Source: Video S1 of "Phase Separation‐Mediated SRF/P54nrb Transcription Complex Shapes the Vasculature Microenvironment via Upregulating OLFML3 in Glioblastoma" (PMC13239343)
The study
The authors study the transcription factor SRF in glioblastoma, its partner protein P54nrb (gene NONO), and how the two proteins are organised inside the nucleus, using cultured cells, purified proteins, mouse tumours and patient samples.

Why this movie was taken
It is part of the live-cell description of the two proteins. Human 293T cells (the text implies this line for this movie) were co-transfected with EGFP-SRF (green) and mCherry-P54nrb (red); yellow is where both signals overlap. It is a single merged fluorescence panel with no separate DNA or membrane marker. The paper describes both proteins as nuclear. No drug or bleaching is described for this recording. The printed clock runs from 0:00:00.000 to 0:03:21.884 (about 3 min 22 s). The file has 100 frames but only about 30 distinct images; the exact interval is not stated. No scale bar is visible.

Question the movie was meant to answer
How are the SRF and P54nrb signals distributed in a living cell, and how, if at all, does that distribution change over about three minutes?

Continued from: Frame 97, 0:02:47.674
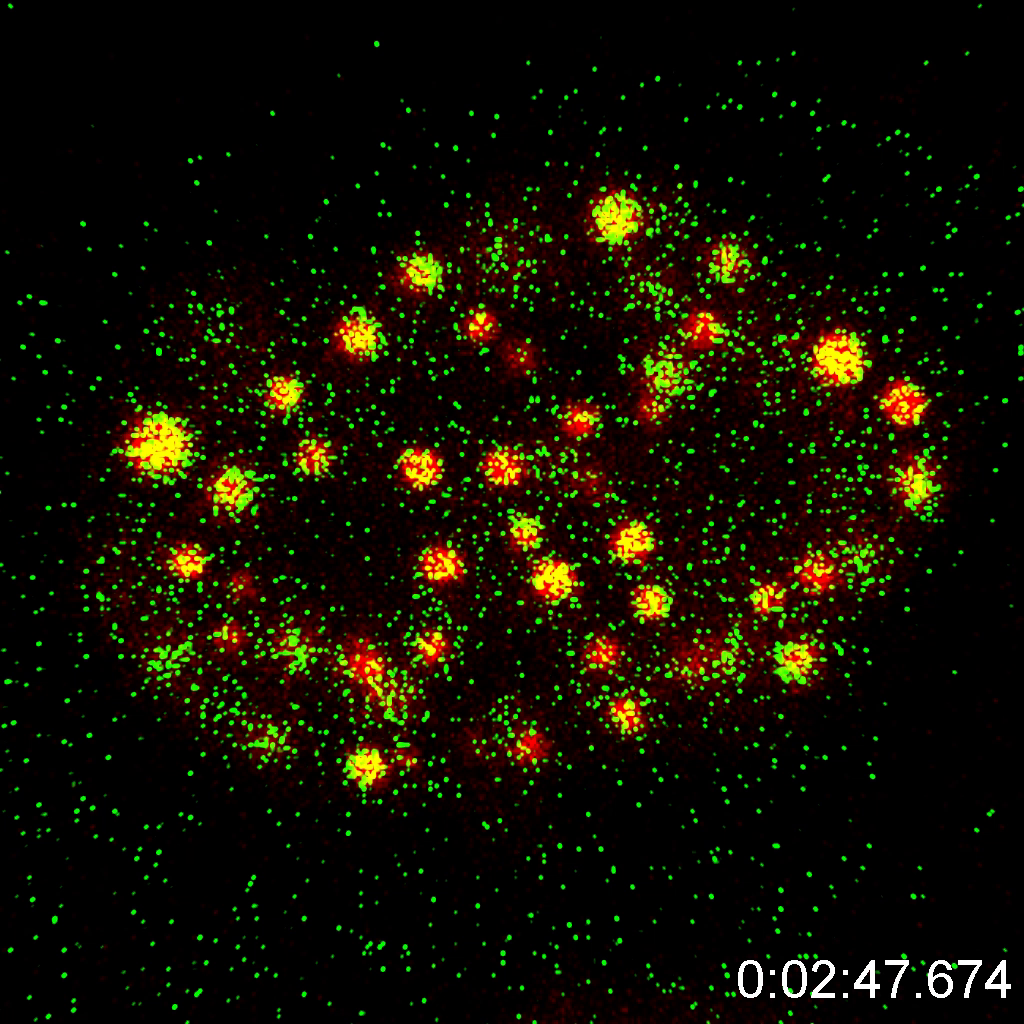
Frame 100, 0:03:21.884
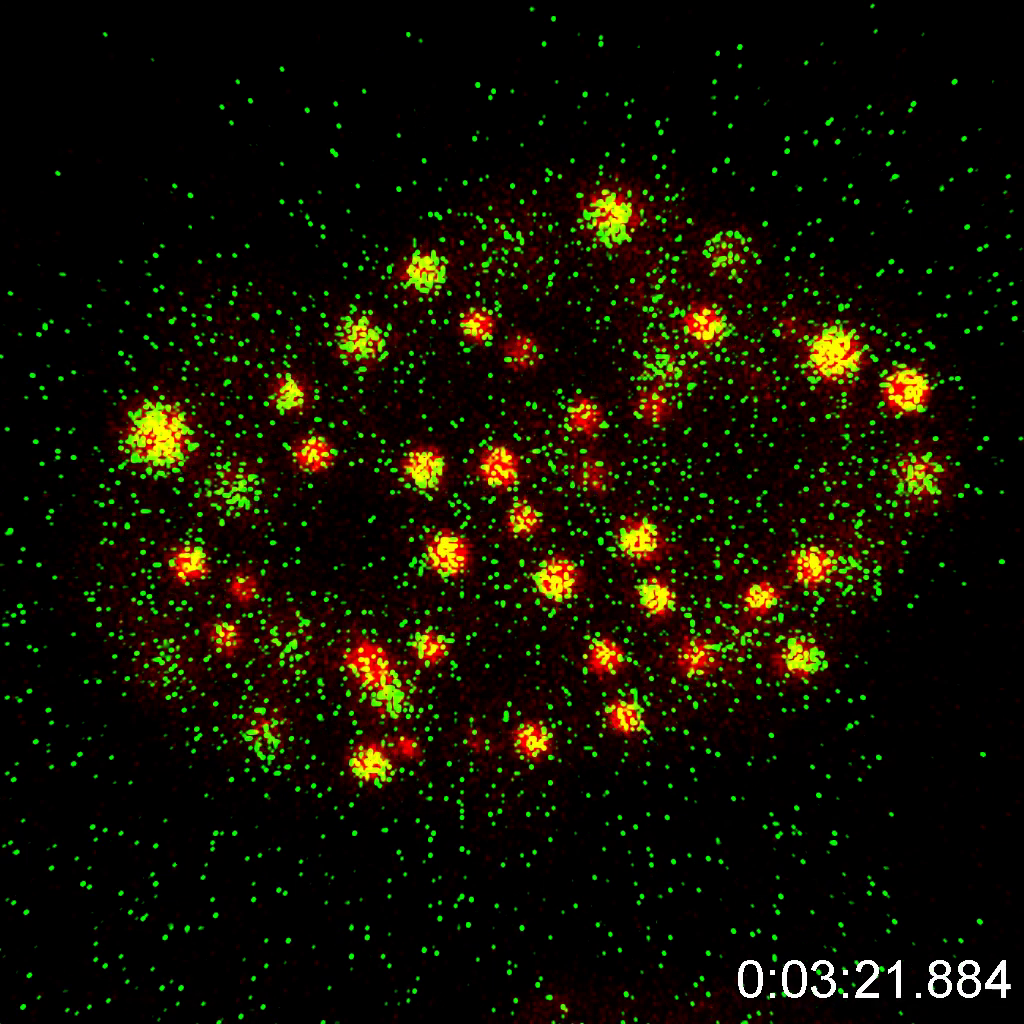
The SRF-P54nrb bodies keep their arrangement to the end: most can still be matched one to one, with no clear new fusion or splitting. One image is held from 168 to 171 seconds and the clock then jumps about 31 seconds, so brief contacts could have been missed. Across that gap the two closely spaced central bodies move further apart, showing that neighbours can separate as well as meet, as expected for bodies jostling in chromatin.

Bodies near the upper right and left margins become diffuse and lose P54nrb signal, while several along the lower right and lower edge sharpen, which probably reflects small depth shifts or nuclear tilt. The large bleached body also blurs, and a companion movie that covers the missing time shows its P54nrb signal spreading and dimming over several images rather than in one step, so this is not a second bleach. Fading bodies look mainly SRF, whereas equally dim bodies that are brightening look mainly P54nrb. The two channels probably focus at slightly different depths, so this is not selective loss of P54nrb.

Overall, SRF and P54nrb share a persistent population of bodies. One apparent fusion and one P54nrb recovery after bleaching support liquid-like behaviour, but SRF exchange in these bodies and any effect on transcription remain untested.

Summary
SRF, a transcription factor, and P54nrb, an RNA- and DNA-binding protein, share several dozen roundish bodies in what is almost certainly one 293T nucleus. Weak multivalent contacts probably hold these condensates together, while chromatin probably limits their travel, as modelled for nucleoli (PMC8613291).

From 0 to 202 s most bodies persist and only jostle locally. At about 33 s, a large body near the left nuclear margin drops to about 13% of its P54nrb signal but keeps SRF. This is almost certainly deliberate bleaching, because a companion movie shows the same body centred in P54nrb alone from before the loss. The displayed P54nrb signal is half recovered about 12 s later and reaches about 88% by 63 s, core and rim together, so P54nrb exchanges with its surroundings within tens of seconds. Saturation makes this recovery look faster and more complete than it is.

Two small central bodies touch at 75 s and become one rounded body by 93 s, which lasts to the end. Other neighbours touch or overlap without merging. Many bodies brighten, blur or fade as they apparently move through focus. The movie therefore supports liquid-like behaviour, with fusion rare, but overexpression may have enlarged or created the bodies.

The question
The movie answers partly. It clearly shows both proteins concentrated in common bodies, from 0 s through 202 s, with P54nrb sparse between them. SRF also leaves a thin signal in the surrounding cytoplasm. The overall pattern persists, with one local P54nrb bleach and recovery (about 33–75 s) and one apparent fusion (75–93 s).

It cannot show whether individual bodies change composition, because one optical plane mixes that with movement in depth. The 171–202 s gap could also hide brief events. Overlap does not prove direct binding, SRF exchange is not tested in these bodies, and one cell cannot show how typical this is.

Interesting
1. Bodies entering focus look P54nrb-rich, then shared, and look SRF-rich as they fade. In 20 of the 24 bodies that changed brightness most, P54nrb passed half of its change before SRF, and at equal P54nrb brightness fading bodies showed over twice the SRF of brightening ones. Margin bodies mostly faded relative to interior ones. Slow focus drift with a depth offset between channels explains this, so colour balance may not be composition (good confidence). Multicolour beads and fast two-channel z-stacks would test it.

2. P54nrb is bleached and returns in one body while SRF stays. SRF may hold its place while P54nrb exchanges, but only mCherry was bleached, so SRF could exchange equally fast unseen (good confidence in P54nrb exchange, low in SRF acting as scaffold). A companion movie, probably EGFP-SRF alone, shows a body losing about two thirds of its signal and regaining most of the loss within about 30 s, which argues against a fixed SRF scaffold. Bleaching each protein in the same body, half-body bleaching and depleting either partner would test this.

3. One close pair merges, yet the lower-left pair still has two centres at 202 s. Chromatin tethering, differing composition or separation in depth could prevent fusion (moderate confidence that contact is insufficient). Three-dimensional tracking with labelled DNA and endogenously tagged proteins would help.

